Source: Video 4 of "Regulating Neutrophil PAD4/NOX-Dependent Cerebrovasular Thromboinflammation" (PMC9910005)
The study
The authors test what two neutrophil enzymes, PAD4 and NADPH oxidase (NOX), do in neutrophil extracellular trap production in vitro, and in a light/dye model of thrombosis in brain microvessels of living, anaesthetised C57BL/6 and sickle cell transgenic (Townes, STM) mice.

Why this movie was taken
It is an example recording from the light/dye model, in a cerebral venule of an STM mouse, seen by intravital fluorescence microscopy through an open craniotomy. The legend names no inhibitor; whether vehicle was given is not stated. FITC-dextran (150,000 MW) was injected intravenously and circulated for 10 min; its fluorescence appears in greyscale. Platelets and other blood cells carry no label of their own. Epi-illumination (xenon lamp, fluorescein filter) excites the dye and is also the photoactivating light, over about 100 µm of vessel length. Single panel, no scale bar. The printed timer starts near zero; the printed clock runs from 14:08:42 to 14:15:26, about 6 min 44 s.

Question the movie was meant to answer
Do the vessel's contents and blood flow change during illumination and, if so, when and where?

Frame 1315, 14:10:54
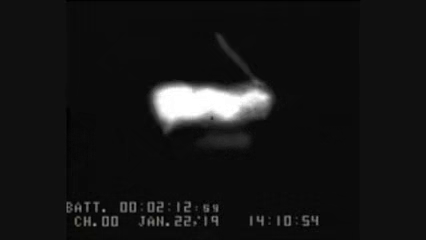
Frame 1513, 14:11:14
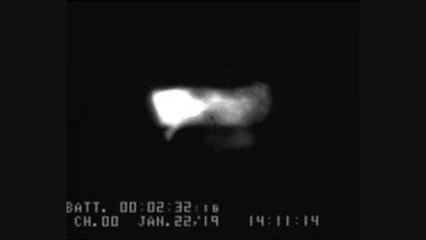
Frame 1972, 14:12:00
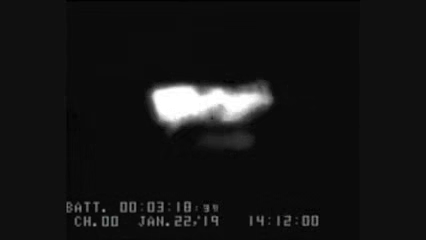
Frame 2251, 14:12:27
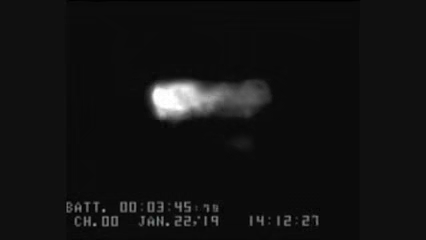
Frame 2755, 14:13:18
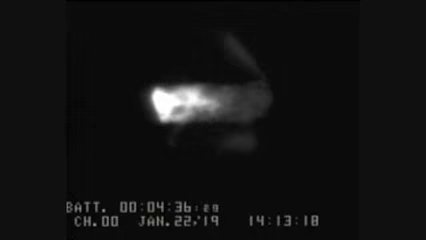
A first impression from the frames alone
A nearly blocked venule reopens within about two seconds, flows for about 15 s, then stalls again. Seen: downstream plasma is dim grey from about 14:11:12 to 14:11:47. By 14:11:59 a bright winding channel reaches the branch end and is still there at 14:12:10. By 14:12:22 it has faded beyond the waist. My notes place grey patches in the waist just before it gave way. The deposits on both walls stay in place during the refill. Inference: the part that yields is a weak, cell-filled core between firmer wall deposits, so the near-stop may partly be a jam of loose red cells or leukocytes rather than completed thrombus. A time-to-cessation endpoint would treat the two alike.

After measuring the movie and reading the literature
Nearly blocked brain venule briefly reopens, then clogs
In one brain venule clotting under light, the dim stretch beyond a narrow waist brightened again within about two seconds, stayed bright for 20-27 seconds and then faded; what gave way was not labelled, and similar reopenings appear in two of the paper's three other films.

What gave way cannot be identified: nothing but plasma is labelled, and no film here can test it. What is seen is one reopening in this sickle-mouse venule. Beyond a mid-segment waist the lumen dims at 138-145 s and stays dim for about 50 s. It brightens within about two seconds near 193 s, stays bright for 20-27 s, not 15 s, and fades. Signal summed over the whole lumen beyond the waist does not overlap between the states: 32.9-58.4 stalled, 64.7-87.3 open, 15.3-30.8 stalled again, and focus-matched frames agree. Background and upper branch do not change, and the picture shifts by only 1.8 pixels, so lamp, gain, focus and drift do not explain it.

Several measurements count against a simple story. The lumen beyond the waist had begun a slow recovery at 178-190 s. Columns from waist to mid-downstream brighten in the same sampled frame, so a start at the waist is not resolved. The small lower-left branch was already fading before the event, so rerouting remains a rival. The flat grey plateau does not prove residual flow, since some late dim periods are as flat. Brightening is strongest along the upper wall, so some wall deposit may have thinned.

Dark patches cross the upstream lumen and waist at 190.8-192.2 s. They may be packed cells, an aggregate or passing blood. I favour an unstable, incomplete thrombus giving way and rebuilding; that is inference. A loose red-cell or leukocyte jam is one version of it, without specific support.

Counting this film, 3 of 4 vessels reopen: this STM venule, a control arteriole and an STM arteriole. The arteriole comparisons are less well focus-matched. The control venule is confounded by movement and is not counted. A control arteriole reopening argues against a sickle-only cause, but four films give no rates.

The paper does not mention reopening. It requires a complete stop for at least 30 s, and the cessation times printed in Figures 3D, 5D and 5E follow the reopenings in all three vessels. So in these three the endpoint did not treat the early near-stop as cessation, contrary to the first reader.

Reflow and reocclusion of unstable thrombi are known after ferric chloride injury, and mouse brain photothrombi recanalise spontaneously. What remains is a new example of a known kind. Labelled platelets, red cells, leukocytes and fibrin at full frame rate would show what yields.

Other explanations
1. Platelet aggregate or embolus shifting (about 40%, sub-case of the 75%). For: larger dark bodies drift downstream at 10-40 s (a check kymograph). Against: none seen leaving at 193 s.
2. Jam of loose red cells or leukocytes yielding (about 20%, sub-case). For: dark patches in upstream lumen and waist just before. Against: they appear less than 2 s before refill, after about 45 s of stall, so they may be passing cells; reopening also occurs in a non-sickle arteriole. The two sub-cases cannot be told apart; the remaining 15% of the class is unspecified.
3. Pressure change or rerouting through the lower-left branch (about 20%, raised). For: that branch falls 64.7 -> 43.6 -> 25.7 -> 18.5 from 145-178 s through 206-213 s, starting before the event, and drops 42->16 at 190.8 s. Against: it does not return in the second stall (11.8).
4. Lamp, gain, shift or focus artefact (<5%). Against: a check. Blur at 205-209 s touches only mid-episode.

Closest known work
Nearest: PMC7151218 (opened), FeCl3 rat carotid; states that occlusive thrombi can embolise with reflow in the mouse version, and scores reflow, reocclusion and re-embolism. Same: reopening then reocclusion as clot instability. Differs: large artery, flow probe, other injury, heparin.
PMC11277306 (opened): mouse distal MCA photothrombus recanalises spontaneously in 416.8 +/- 96.4 s, thrombus found downstream. Differs: rose bengal, artery, light off at occlusion.
PMC7697101 (opened): same model in STM; passages found report onset and cessation only.
PMC4561902 (opened): cerebral vessels; occlusion = cessation >1 min; the search for emboli found no such report.
Left as new: only the example itself, second-scale reopening during continued FITC-dextran illumination in a cerebral venule (n=1) and two arterioles.

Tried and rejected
Rejected as causes: lamp/gain step, defocus, shift (1.8 px), repeated frames. Rejected as measures: frame-to-frame correlation, flat plateau as proof of flow, lumen width by threshold because of saturation. Withdrawn from my first version: onset at the waist, doubling from plateau, residual flow as likely. Two reads of PMC11306028 opened an unrelated paper and are unused. Searches covered titles/abstracts only.

